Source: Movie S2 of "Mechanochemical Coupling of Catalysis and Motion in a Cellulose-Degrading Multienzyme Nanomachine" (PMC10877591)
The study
The authors use high-speed atomic force microscopy (AFM) in liquid to follow single cellulosomes, megadalton complexes of cellulose-degrading enzymes on a scaffold protein, on isolated fibres of never-dried bacterial crystalline cellulose. They track each complex's position and shape and the local fibre structure.

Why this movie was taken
It collects examples of native cellulosomes from Clostridium thermocellum on cellulose. There are no cells and no fluorescent markers: false colour is surface height, from dark blue (low) to white (high). The full scale is printed at top right (14 nm when panel a is shown, 15 nm with panel f). The layout has six panels, a to f; in the first frame only a is filled, in the last only f. The text cites a, c, e and f for smooth fibril regions and b and d for rough ones. Scale bars in a and f are 200 nm. AFM in the study ran at up to 2 frames/s. A clock is printed, but its format is not explained and it does not run continuously between panels.

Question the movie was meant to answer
What, if anything, changes over time in the position and shape of the cellulosomes and in the height and form of the cellulose beneath them?

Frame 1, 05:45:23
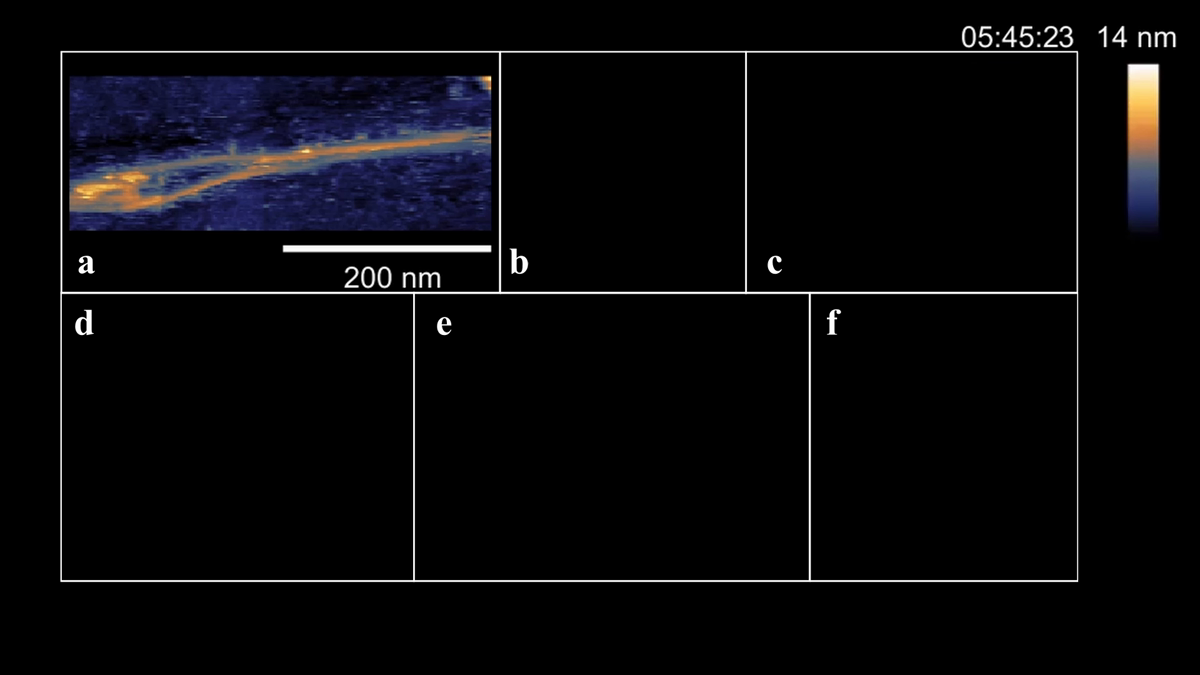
The system is an extracellular machine on its solid substrate: *C. thermocellum* cellulosomes on bacterial cellulose. From other work, the scaffoldin CipA carries nine cohesins that bind enzyme dockerins, joined by flexible linkers, plus a family 3 carbohydrate-binding module that grips crystalline cellulose. Exo- and endoglucanases held together this way cut neighbouring chains, releasing mainly cellobiose and other short cello-oligosaccharides. The substrate is parallel glucan chains packed into crystalline fibrils, which bundle into fibres. The experiment asks whether a bound complex stays put, travels or reshapes itself, and whether the cellulose beneath it thins, splits or roughens. Height is the only contrast, so enzyme and cellulose must be told apart by shape and behaviour.

In panel a, cellulose runs as a long, fairly smooth fibre, mostly mid-scale in height, that separates at one end into two strands some tens of nanometres apart. Where they diverge most, a taller, irregular mass several tens of nanometres across sits on them, probably one or more bound cellulosomes, though tangled fibril could look similar. A small high point near the fork is too slight to assign. The split may be native bundling rather than enzymatic damage; one frame cannot show digestion or movement.

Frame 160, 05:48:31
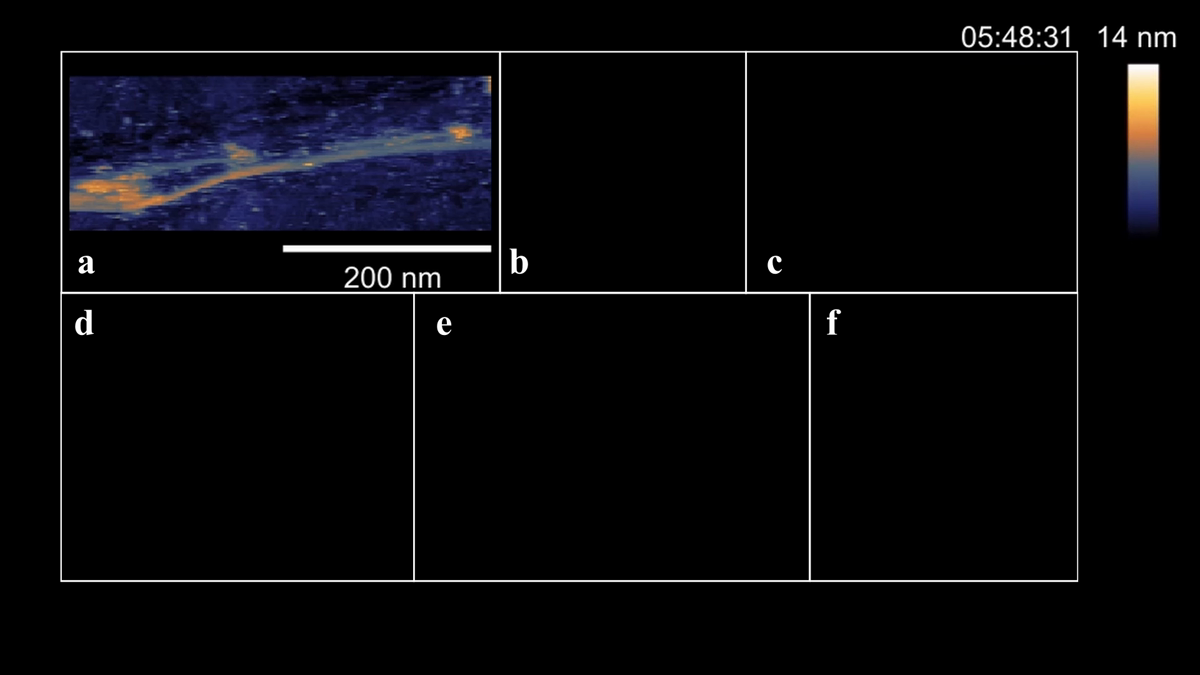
Two tall bodies, probably cellulosomes, travel one behind the other along the cellulose toward the fork, and the cellulose is lower after each has passed. The leading body gathers out of the ridge beyond the fork by about 05:45:50, moves about 75 nm by 05:46:25 and halts at the fork by about 05:46:32. The second appears at the far end by 05:45:57 and follows on the same side of the fibre, covering almost 90 nm by 05:46:39 before it fades short of the fork. Both average about 2 nm/s. Shared direction and track fit processive cutting, since each cellobiose is about 1 nm long, and argue against free diffusion. The second body stretches to nearly 70 nm along the fibre at 05:46:11, draws in to 35-50 nm and then lengthens again, as an assembly on flexible linkers might if its leading enzymes advance before the rest.

The upper part of the ridge loses about 2 nm behind them by 05:46:32 and little more for the next two minutes, while the lower strand beside it keeps its height. A baseline change therefore cannot explain the loss. Removal of surface cellulose is the likeliest reading; a loosened fibril carried off with the bodies, perhaps helped by the tip, would look similar.

The body at the fork remains tall until about 05:47:22 and then flattens to a low projection without leaving clearly. Another tall body enters at the far end by 05:48:21.

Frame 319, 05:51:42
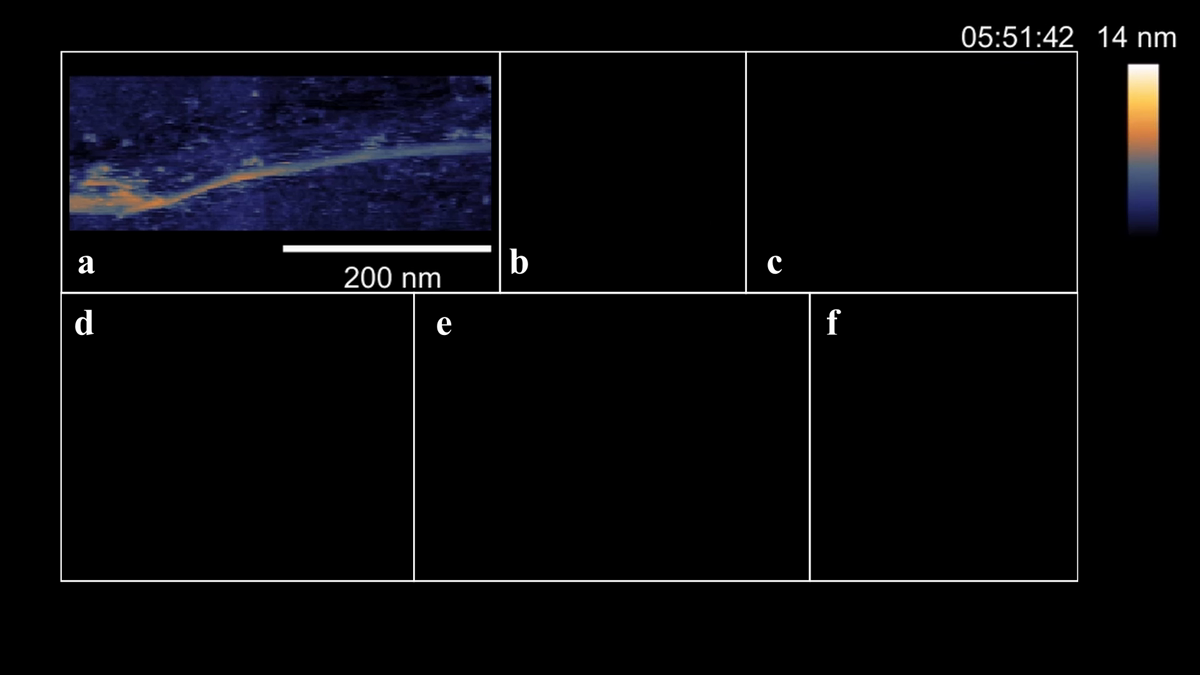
Two more runs, probably by cellulosomes, strip the upper strand of cellulose on both sides of the fork. The body that entered at the far end follows the track of its predecessors, moving about 80 nm from 05:48:35 to 05:49:31 at roughly 1.5 nm/s. It stretches and gathers on the way, stops short of the fork and fades after about 05:50:06.

Meanwhile the body parked at the fork rises again at 05:49:38, while the other is still some 120 nm away, so contact between the two did not restart it. It spreads along the thin strand at 05:49:59 and draws into a compact peak as it advances, about 100 nm in all by 05:50:48, again near 1.5 nm/s. If the low projection at the fork was the same complex throughout, its stall of about three minutes was reversible.

The thin strand ahead of this body still stands 4-5 nm high just before it arrives and is near background once it has gone. Beyond the fork, what remained of the upper strand also sinks toward background, leaving a single ridge. The main strand keeps its height, so digestion along the track fits best, although peeling of a loosened fibril remains possible. The body is gone by 05:50:55, merged into the wide mass or detached; the mass itself is lower and looser by the end.

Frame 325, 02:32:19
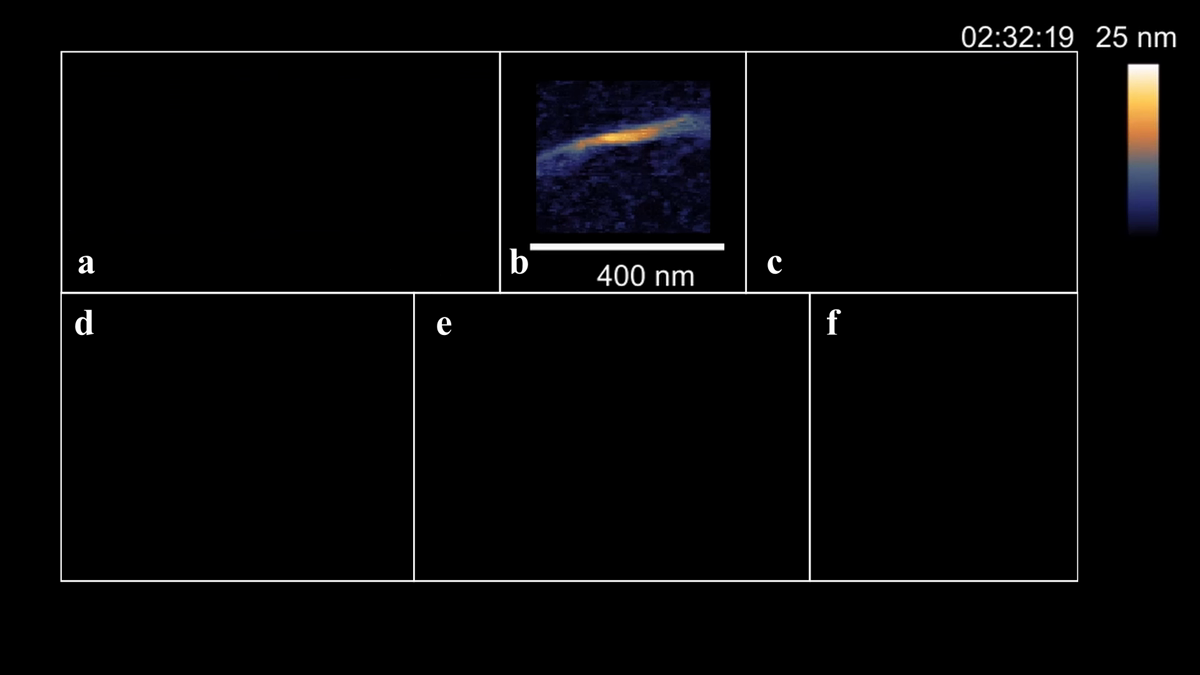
The comparison moves to another cellulose fibre in a separate recording, so the difference from panel a is not a change over time, and panel a's digestion reading gains no new support here. Heights must also be read afresh on a 25 nm scale. This fibre, which the text places among the rough regions, stands roughly 10 nm high toward its ends and climbs to around 20 nm along its middle, so more material is stacked there.

The tallest stretch runs about 100 nm along the fibre axis. From other work, a compact *C. thermocellum* cellulosome is some 20 nm across, though flexible scaffoldin linkers let it spread. The crest is therefore probably a thicker cellulose bundle, one or more complexes lying along it, or both. If cellulosomes are there, the crest should shift or change shape, or the cellulose beneath should lower; one frame shows neither movement nor digestion.

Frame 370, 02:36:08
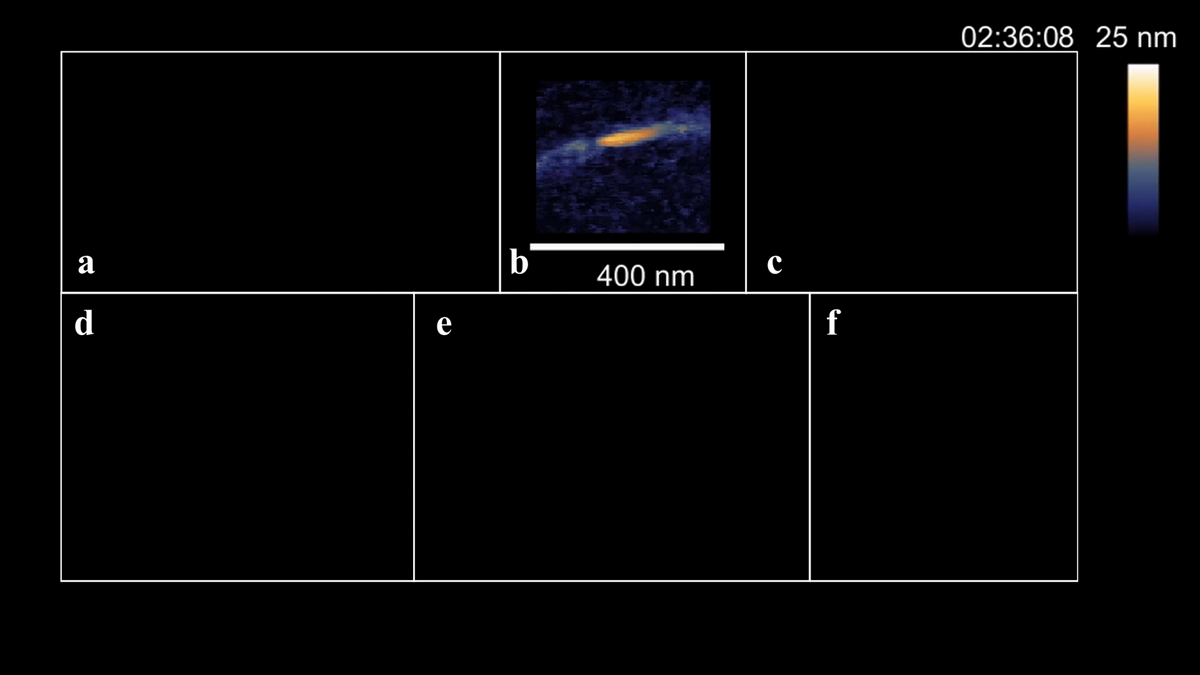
The fibre breaks on one side of the tall crest and a compact body, possibly a cellulosome, appears on the far side of the break. The cellulose tapers continuously from the crest until 02:33:57. At 02:34:14 a gap some 25 nm long separates the crest from a rounded body about 40 nm across, which stands 14-15 nm high where the fibre had been 10-11 nm. Height has thus been gained there, not just left behind, as expected if an assembly gathers into a peak. It then spreads to about 50 nm along the fibre, and its centre shifts some 10 nm away from the crest by 02:34:46. By 02:35:19 it has gone, leaving cellulose a little lower than before at about 8-9 nm.

One reading is that a complex on the taper cut through a thin spot, rounded up and left. A strained fibril end that snapped, curled up and was later digested or swept off by the tip would look similar. Tip overshoot beside a steep body may deepen the gap, but it persists and was absent earlier.

The crest keeps most of its height and, once the gap has opened, a length near 140 nm; the flank beyond its other end finishes slightly lower. It may be undigested thick cellulose or stalled, clustered cellulosomes. The gap does not steadily widen.

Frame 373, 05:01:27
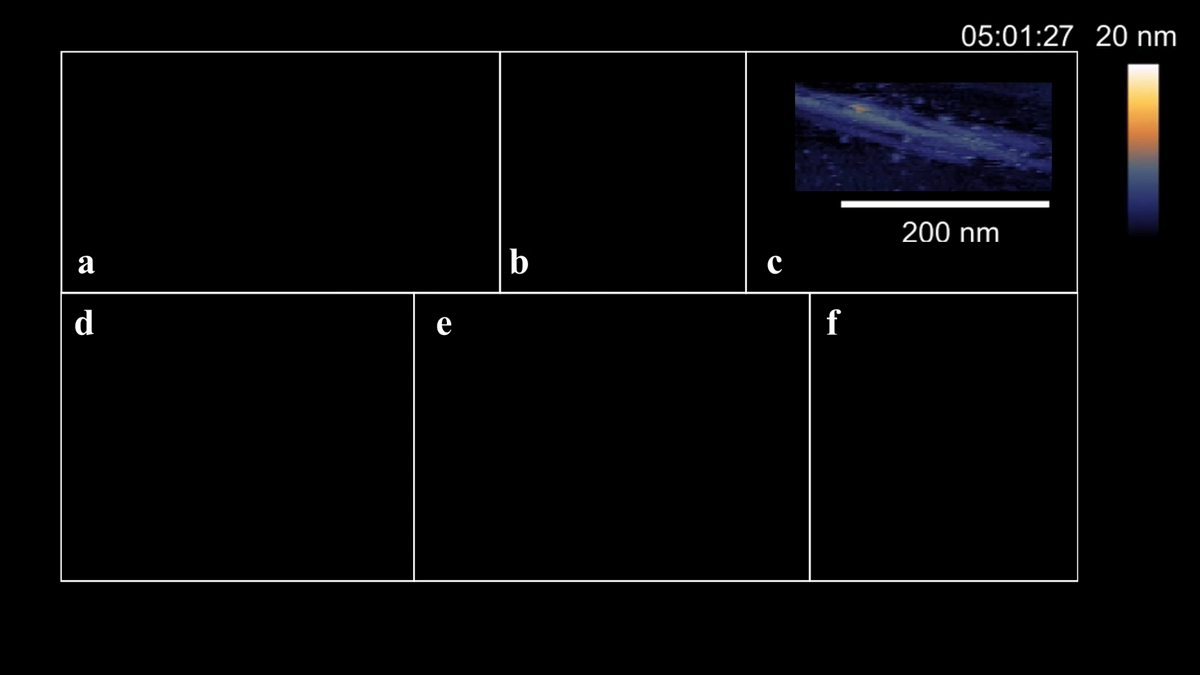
The view switches to a third cellulose fibre in a separate recording, so its difference from panel b is not a change over time. This fibre lies in a region the text calls smooth. On the new 20 nm scale, it is a band roughly 40-50 nm wide, with a narrow ridge about 6-8 nm high running along lower flanks, probably several fibrils bundled side by side.

One small body, about 15-20 nm across, sits to one side of the ridge and rises only some 2-3 nm above its crest. It is the best candidate for a bound cellulosome. It is lower than a compact complex would be expected to stand, so it may be spread by its flexible linkers, partly sunk between fibrils, or just a local cellulose defect. Smaller bumps along the fibre's edge and on the nearby support could be loose enzymes, fragments or debris. Travel along the ridge, with cellulose lowering behind it, would mark the body as an active complex; one frame shows neither.

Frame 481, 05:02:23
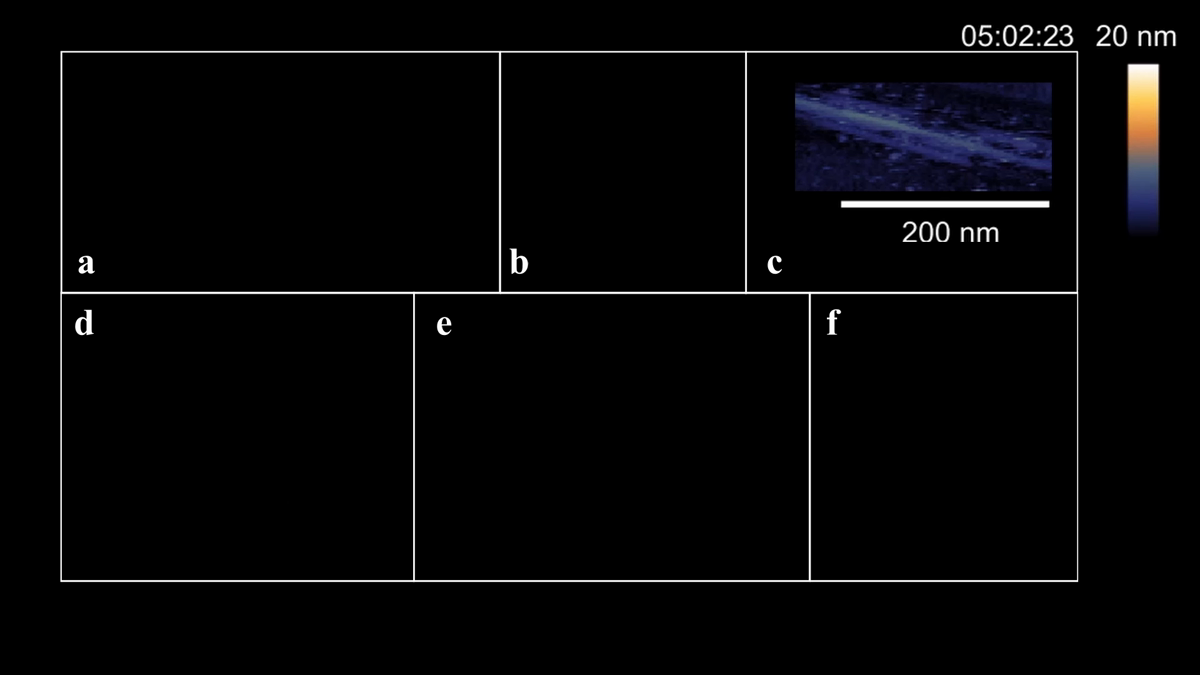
A second body, probably a cellulosome, binds this smooth fibre and works its way back along it, spreading as it goes, while the central cellulose ridge survives. The first body is missing by 05:01:33, when the second sits about 120 nm farther along. A faint trace of the first shows again at 05:01:38, beside the second, so these are probably two complexes; one walking between the sites would need more than 20 nm/s.

The second body then moves toward the first one's site, about 20 nm by 05:01:50 and 65 nm by 05:02:17, averaging 1.5 nm/s. It starts elongated along the fibre, narrows, gathers into a compact peak at 05:01:55 and collapses at 05:02:01 into a low, ragged patch. That patch keeps advancing, drifts toward the fibre's edge and is gone by 05:02:23. The one-way course fits a complex pulling itself along as it cuts, but its loosening shape would also suit a poorly held assembly dragged by the tip. From other work, cellulosomes leave cellulose slowly and many never do (PMC13010264), so such early loss may have needed help.

The ridge keeps its height. Only near the second body's first position does a dip deepen, by about 2 nm, between the ridge and a side strand, mainly after the body has moved on. That could be local removal or fibril separation.

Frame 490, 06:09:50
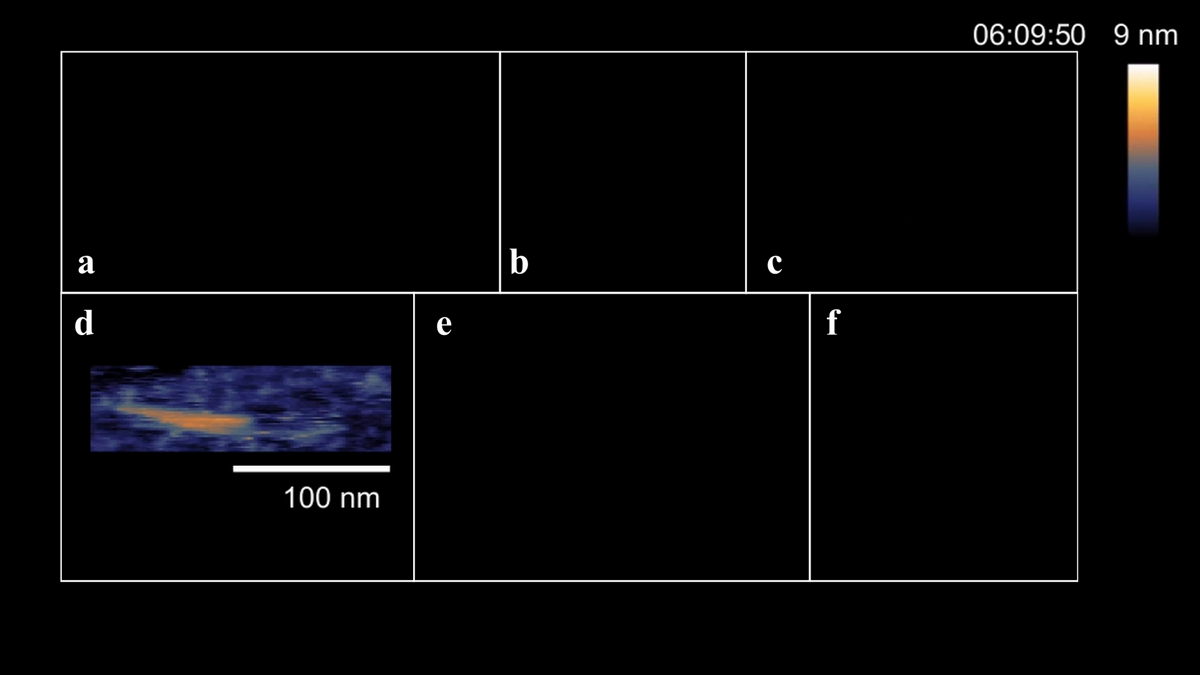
The view moves to a fourth piece of cellulose in a separate recording, so its difference from panel c is not a change over time. In this region, which the text calls rough, the main structure is a slender body about 85 nm long and 10-15 nm wide, tapered at one end and blunt at the other. On the new 9 nm scale it stands only about 5-6 nm high, above a mottled surroundings of roughly 1-3 nm.

That height suits a short stretch of one or a few thin cellulose fibrils better than a compact cellulosome, although a complex stretched out by its flexible linkers could look similar. Beyond the blunt end, low broken material continues for about 60 nm; it may be thinned cellulose or loosely held enzyme, and its streakiness suggests movement under the tip. The blunt end could be a digestion front or simply a pre-existing break. Progressive shortening from that end would favour digestion; one frame cannot show it.

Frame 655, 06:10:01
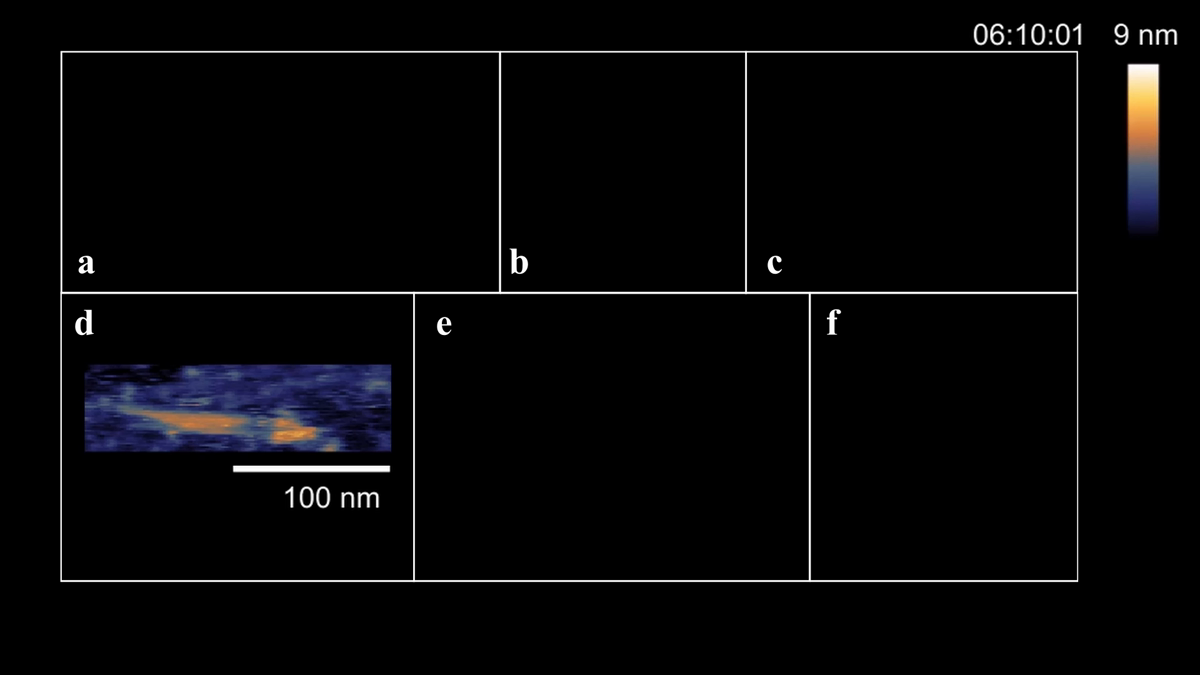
A flexible body, probably a cellulosome, appears on the low material beyond the fibril's blunt end and then moves toward that end. A low, stretched patch thickens there at 06:09:52, becomes a ragged set of peaks at 06:09:53, and by 06:09:55 is a mass about 25-30 nm across and some 6-8 nm high. This could be a complex landing and gripping through its cellulose-binding module, or a spread one gathering on its linkers; the early streakiness fits a loosely held assembly moving under the tip.

From 06:09:55 its centre shifts about 15-20 nm toward the blunt end, about 10 nm of it by 06:09:57. At 06:09:58 the body collapses into a thin, ragged arc, and within a second it gathers again a little closer to the fibril, ending wedge-shaped. This step accompanied by loosening and regathering suggests that some contacts let go while others held. It fits repositioning on flexible linkers, diffusion or tip pushing as well as processive cutting.

The slender fibril keeps its length and most of its height, and its blunt end does not retreat, so digestion is not shown. The low material now looks more like a mobile complex or the path beneath it than just thinned cellulose.

